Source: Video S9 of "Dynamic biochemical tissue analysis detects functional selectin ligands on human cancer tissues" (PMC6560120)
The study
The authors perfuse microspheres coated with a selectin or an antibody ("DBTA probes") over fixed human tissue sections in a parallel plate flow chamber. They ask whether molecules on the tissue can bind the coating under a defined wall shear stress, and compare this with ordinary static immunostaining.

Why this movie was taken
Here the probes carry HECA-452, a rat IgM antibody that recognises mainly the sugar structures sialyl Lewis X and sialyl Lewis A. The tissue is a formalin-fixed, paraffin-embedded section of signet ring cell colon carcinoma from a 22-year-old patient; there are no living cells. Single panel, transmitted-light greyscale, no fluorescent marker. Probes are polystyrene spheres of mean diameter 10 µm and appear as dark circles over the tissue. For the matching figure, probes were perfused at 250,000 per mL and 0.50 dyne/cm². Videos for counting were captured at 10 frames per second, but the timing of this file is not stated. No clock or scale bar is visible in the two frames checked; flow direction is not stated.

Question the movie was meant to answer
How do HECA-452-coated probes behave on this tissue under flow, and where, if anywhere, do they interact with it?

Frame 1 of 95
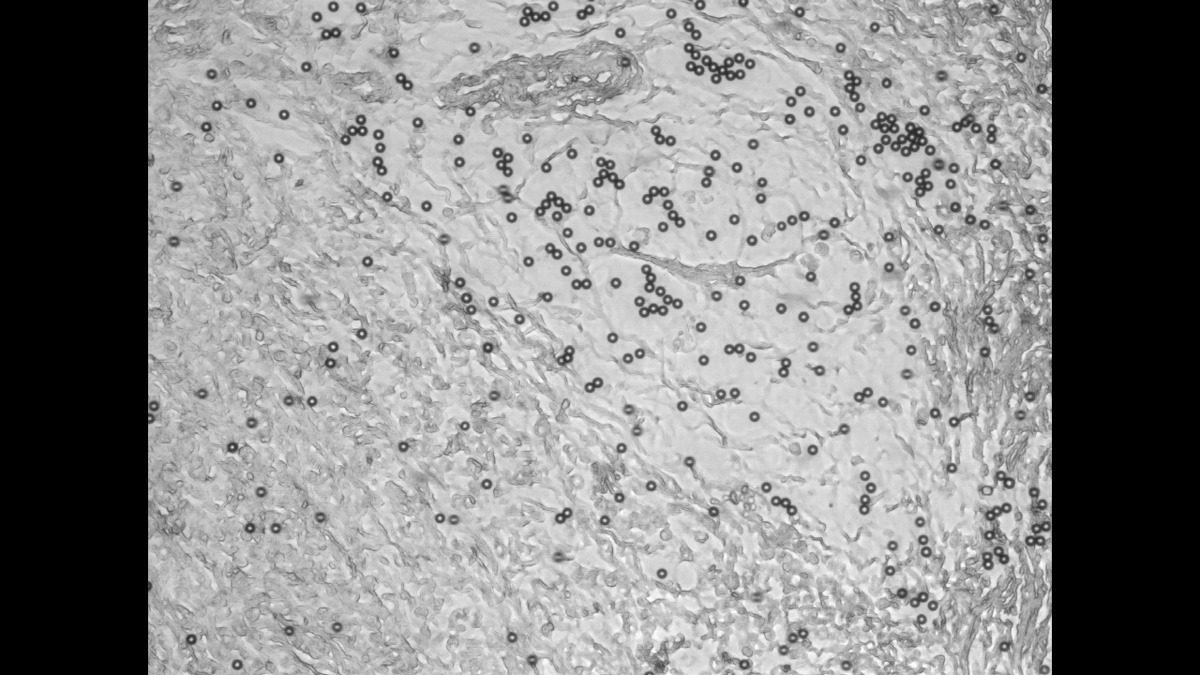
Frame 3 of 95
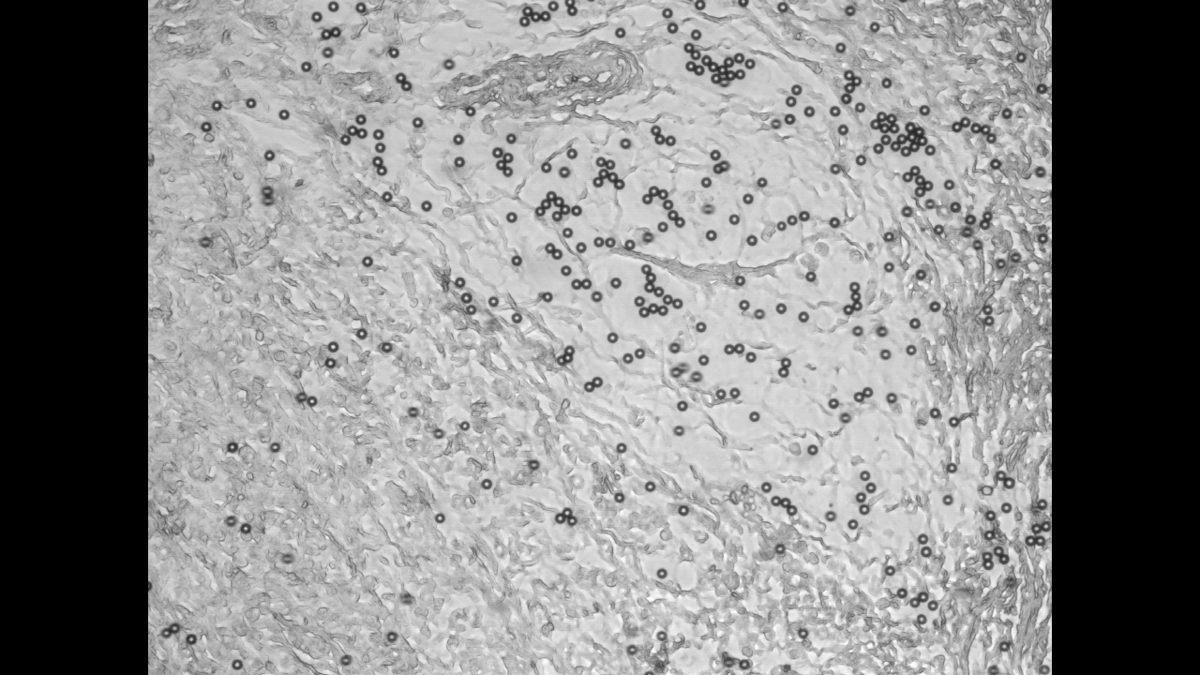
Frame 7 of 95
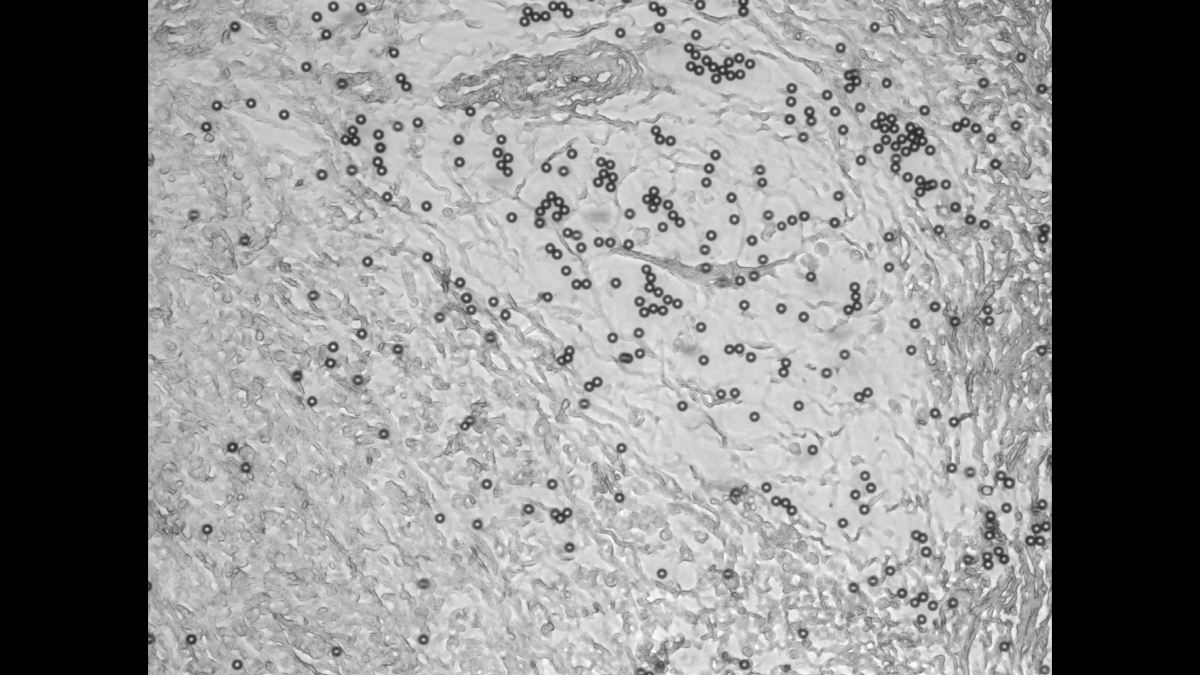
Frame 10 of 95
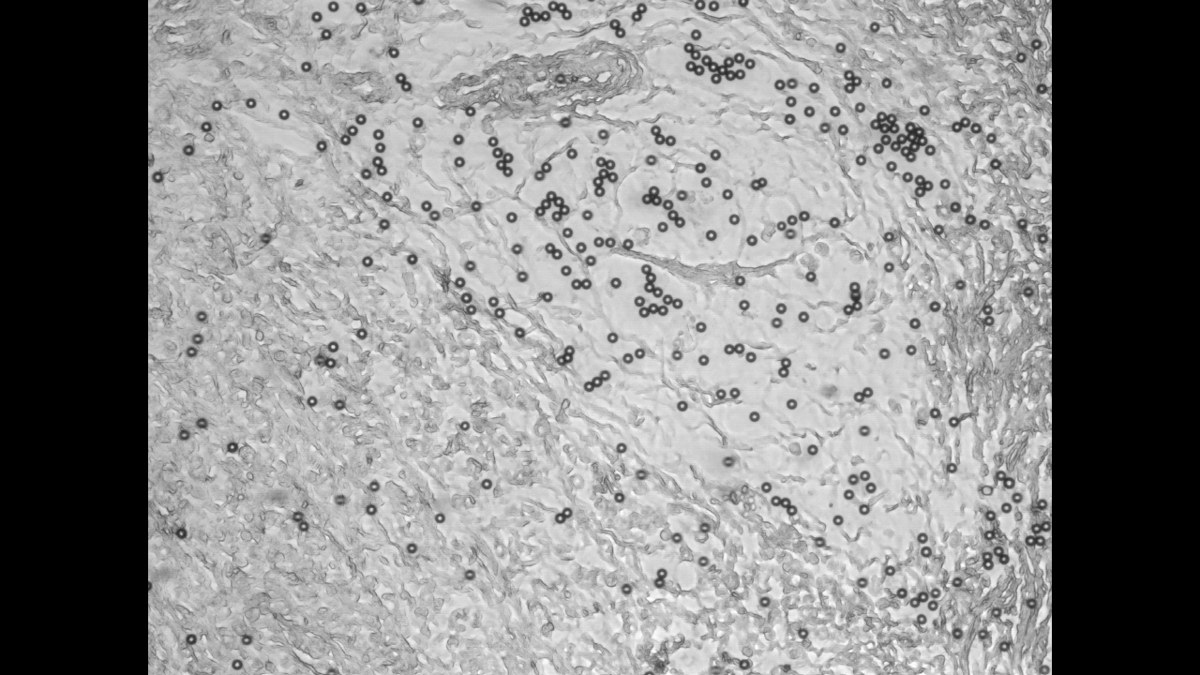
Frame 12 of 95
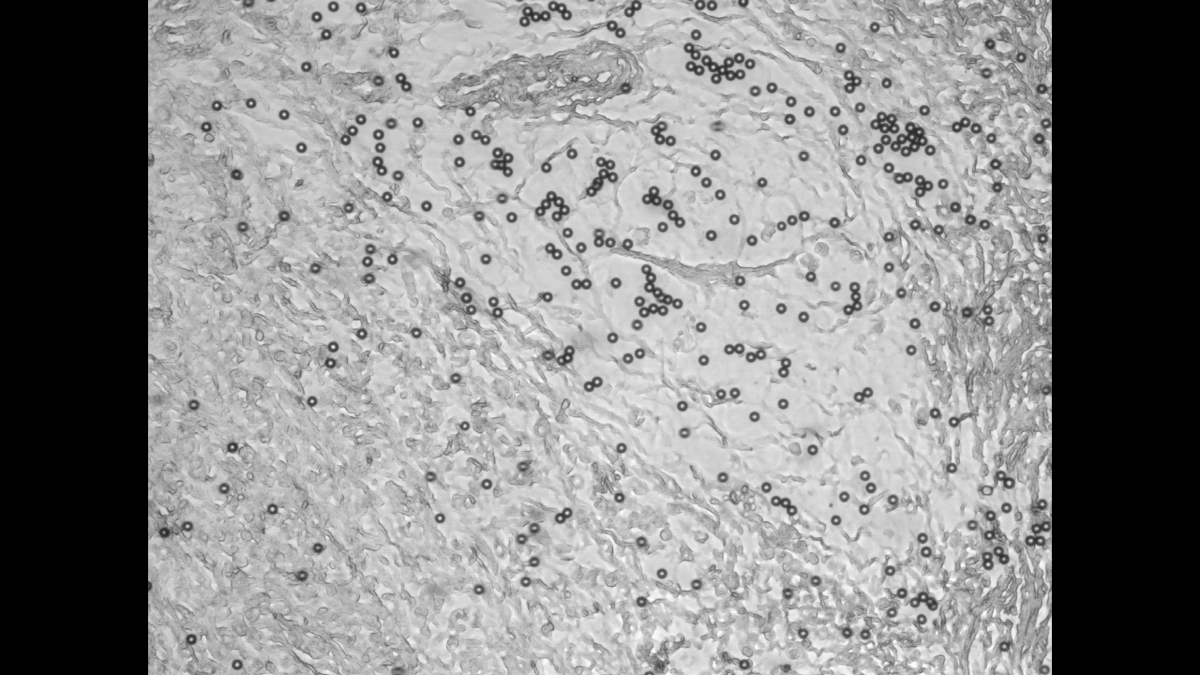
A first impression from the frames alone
Passing probes may be too fast to be touching the tissue, so capture could be limited by probe height rather than ligand encounter. Free probes mostly travel about 4 to 9 diameters per frame and creepers less than about 1, with few in between. If the file plays at the stated 10 frames per second and the matching figure's 0.50 dyne/cm² applies, a water-like medium has a wall shear rate near 50 per second. A 10 µm sphere almost touching the wall should then move at no more than about 250 µm/s, or 2.5 diameters per frame. Passing probes would therefore ride well clear of the surface, which explains why they overlap held probes without slowing. The two speed classes would then be two height classes, and counts of passing probes would overstate failed binding encounters. The frame interval is not stated, so this is conditional.

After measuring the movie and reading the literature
Some passing beads fly over captured ones
In one movie of a tissue-binding test, some passing beads cross partly on top of beads already stuck to the tissue, so at that moment they are probably too high to touch it, but whether height limits how many beads are captured was not tested.

Do passing probes touch the tissue? The clock needed to answer from speed alone is missing, and one decisive test went partly against the proposal, so that comes first. When actual passer positions were fitted without choosing tracks by what happened later, none of 1,362 lay within 3 px of a held probe's centre (8.0±2.9 expected) and 9 within 5 px (22.7±5.1 expected). Passers therefore do not glide over held probes as if nothing were there, unless stacked spheres mislead the fit. My earlier chance-level result used predicted centres and is withdrawn at those distances.

Partial overlap remains. In 37 of 1,362 cases centres were within 7 px, against 43.2±7.0 by chance, and superposed rings are visible. Spheres 10 µm wide cannot do this side by side; those passers were probably several µm off the tissue at that moment. This was seen in S9 only. S10 had too few events.

The speed gap is real: a median of 64 px per frame for passers, with almost nothing at 10-30 px. It does not require two heights, because a free sphere almost touching a wall still moves at about half of shear rate times radius.

Timing gives conditional support. Supplementary Fig. S1c implies a near-wall ceiling of about 300 µm/s at 0.50 dyne/cm²; S9 at 10 frames per second would be about 630 µm/s. In S8, with a stated rate, one in-focus pair moved at about 1,600 µm/s against a ceiling of about 450. But S10, nominally the same probe and stress, moves half as far per frame, near the ceiling, so timing, shear or height differs between files.

About 50 sharp movers per frame is far too many for a thin slab of suspended probes. Probes that settle, then hop over or around obstacles, would fit this enrichment, the missing dead-centre overlaps and the small lag on head-on approach. That mechanism is untested. Controls S2 and S3 have similar passer speeds (57 and 68 px), so the coating does not set the speed.

The paper treats in-focus passers as adjacent to tissue and reports only attached probes, so it does not itself use passers as failed encounters. Nearest opened work already links near-wall sphere speed to height. Verdict: fast passers confirmed; momentary clearance likely for a counted minority; two height classes unnecessary; height-limited capture untested. A modest caution about the assay.

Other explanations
1. Passers travel near the surface and hop over or around held probes (0.45). For: missing dead-centre overlaps, extra lag, reduced head-on continuation in the fastest class, settled-layer enrichment. Against: partial overlaps are at chance; mid-speed classes show no significant loss; fastest-class loss may be detection in crowds.
2. Frame interval longer than 0.1 s (0.35 for some contribution). For: S10, nominally the same condition, has half the displacement (31 vs 64 px). Against: cannot create overlaps; S8 too fast at its stated rate.
3. True shear above nominal (0.1). The formula 3Qµ/(2WH²) needs H as half-height, but no misuse was found, and Supplementary Fig. S1c uses an ordinary shear rate.
4. The speed gap is just bound versus free (0.75 that this accounts for the gap). A free sphere keeps about half of shear rate x radius even almost touching (established knowledge), so two height classes are unnecessary.
5. Optical bias in locating stacked spheres explains the dead-centre deficit (0.3): calibration assumed simple multiplication of transmission; 90th-percentile error was 9.2 px.
Focus undecided: centre brightness 0.744 held vs 0.780 moving, overlapping spreads.

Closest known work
Nearest opened: PMC4968475: 10 µm spheres near a wall at 0.1-1.0 dyne/cm²; translational speed agrees with Goldman theory, and speed is cited as a measure of distance from the wall. Same physics and size; smooth channel, no tissue or held probes.
PMC5345883 (opened): same group's L-selectin assay; 'constant flux' delivery using a cited particle-delivery analysis; no passer height in the passages read.
Left as new: only the count of partial superpositions on held probes in one tissue movie.
Not opened, search results only: PMC2787012, PMC11894259, PMC5059681.

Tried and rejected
Chance-level overlap of predicted centres: superseded by fitted actual centres. Corridor crossings on three-frame tracks, about half of expected: those tracks demand matched darkness, which overlap removes. An earlier forward test gave a large deficit for slow head-on tracks (7 of 22 vs 76% of 80 within 10 px) that was not significant in the improved version (18/31 vs 70/100, p=0.27). S1 gave one significant loss (5/22 vs 90/147, p=0.001), but its creeping probes make tracking unreliable. Focus as a height gauge: undecided. EDTA timing: the two legend lists disagree and held counts are flat. S8 against Fig. 3a: compatible (~11 vs ~10 µm in 200 frames), not conclusive.

